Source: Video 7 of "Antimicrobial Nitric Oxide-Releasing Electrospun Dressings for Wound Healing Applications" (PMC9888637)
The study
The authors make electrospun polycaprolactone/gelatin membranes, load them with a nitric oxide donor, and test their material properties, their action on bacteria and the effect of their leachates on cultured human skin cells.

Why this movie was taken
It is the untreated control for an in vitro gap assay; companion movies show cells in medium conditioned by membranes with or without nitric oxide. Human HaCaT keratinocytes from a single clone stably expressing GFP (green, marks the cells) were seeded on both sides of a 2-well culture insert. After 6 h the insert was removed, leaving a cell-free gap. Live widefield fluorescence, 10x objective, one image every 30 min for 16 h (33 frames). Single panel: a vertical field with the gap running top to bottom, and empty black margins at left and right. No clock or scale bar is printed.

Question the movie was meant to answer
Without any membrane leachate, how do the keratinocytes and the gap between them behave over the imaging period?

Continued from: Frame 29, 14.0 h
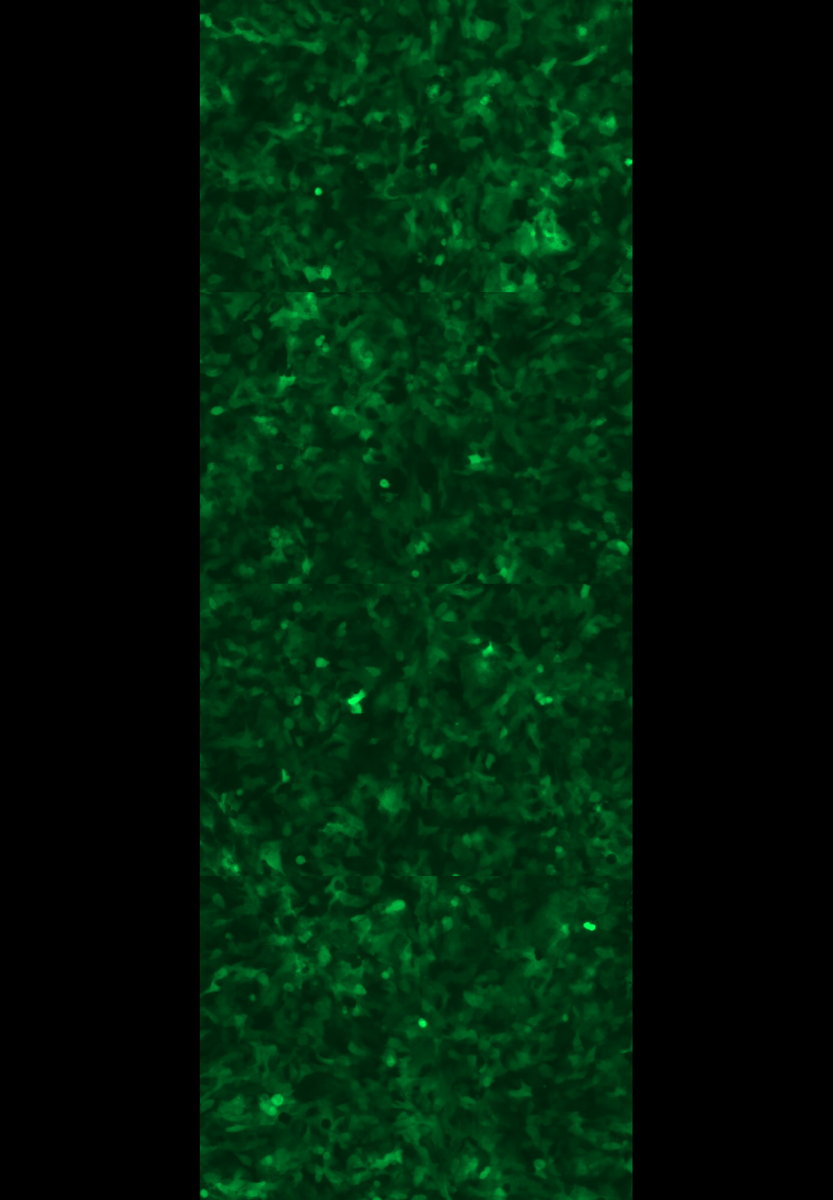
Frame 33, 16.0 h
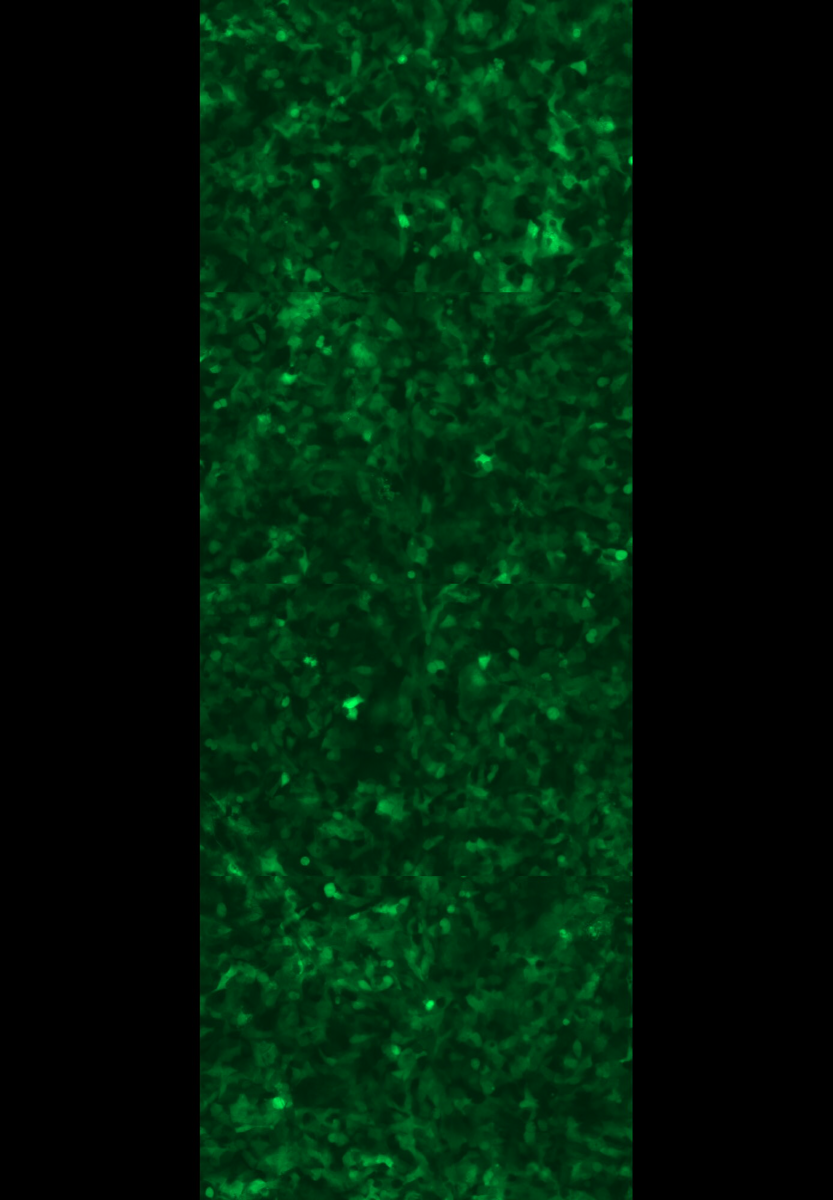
The keratinocyte sheet has settled from directed invasion into local rearrangement. No gap reopens at the join, and cells on its two sides drift slightly outward on average, at roughly a tenth of their top invasion speed, while some others still edge inward. Over much of the join's length, cells on one side also creep along it faster than those opposite, at up to a third of that top speed. With no coordinated advance left, contact inhibition and crowding remain the likely brake, though junction state is unseen. Near the middle of the join, an elongated cell becomes clearer along it by 15.0 h, consistent with continued reshaping.

Cells turn over without breaking the layer. One bright round cell near the join splits into two by 15.0 h and the pair respreads by 15.5 h, a probable division; the other becomes angular and shifts along the join, so it probably respread. At least one more cell near the join splits into a pair by 15.5 h. The daughters of the 12.0 h division break into specks from 15.0 h and fade, so both probably died. Another round cell, several rows from the join, fragments and is gone by 16.0 h. One spread cell rounds up by 16.0 h, its fate unresolved.

Without leachate, then, these keratinocytes close the gap in about 13 h, mainly by collective migration, and hold it closed.

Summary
HaCaT keratinocytes treat a free edge as a cue to invade. In other keratinocyte cultures, border cells extend actin-driven lamellipodia, and cadherin junctions carry the pull to followers; here only movement and shape are visible. Both sheets started slowly and sped up, the gap losing about 6% of its starting width per hour at first and 11% by 6 to 8 h; about 70% was left at 4 h, half at 6 h and under 30% at 8 h. Bright cells many rows back soon kept pace with the front, so this was collective migration rather than spreading of the border alone. Straight edges became bulges and bays. Opposing bulges met at about 9 to 9.5 h, breaking the channel into pockets that closed by about 13 h. Motion then faded, first near the join and later farther back, probably through contact inhibition and crowding. By 16 h one continuous layer was rearranging locally without reopening. Scattered cells died, and at least a dozen rounded up and split into pairs, including one at the closing front, but these are too few to explain closure.

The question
Without leachate, the keratinocytes migrate promptly as cohesive sheets, close the whole visible gap in about 13 h and keep it closed. The movie answers this clearly for cell behaviour. The 0, 4 and 8 h frames show the accelerating advance, the 12 h frame the last pocket, and the 14 and 16 h frames the merged, quieter layer. It answers only partly why: junctions, Rac, ERK and the cell cycle are not labelled, dim lamellae make the exact contact time uncertain, and divisions of dim cells would be missed. One field gives no measure of variability, and any effect of leachate or nitric oxide requires the companion movies.

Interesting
1. Deep followers advance with the front. Cells far behind each border travelled about half the original gap width by 12 h, and in one sheet the border started first and followers caught up within about 2 to 3 h. Traction or front-to-rear ERK activity, known in other epithelia (PMC12377714), could recruit distant rows. I am confident of the movement, less of the rearward spread, which was clear on one side only, and not of the mechanism. Velocity mapping with traction microscopy, an ERK reporter and E-cadherin knockdown would test it.

2. Bulges arise within the first few hours from nearly straight edges, then keep their lead, and bays stay behind until late. Crawling probably outweighs any contractile purse-string; confidence is moderate. Live actin and myosin imaging, with Rac/Arp2/3 or myosin inhibition, could separate them.

3. Stopping begins at the join, where cells fall to half speed by about 11 h, and reaches deep rows more than an hour later. By 16 h the two sides drift slightly outward, and one side creeps along the join past the other. This could be a spreading stop signal followed by release of tension or crowding pressure. I am fairly sure of the order, less of the recoil. Laser cuts across the join at successive times, with YAP and density measurements, would distinguish tension from crowding.

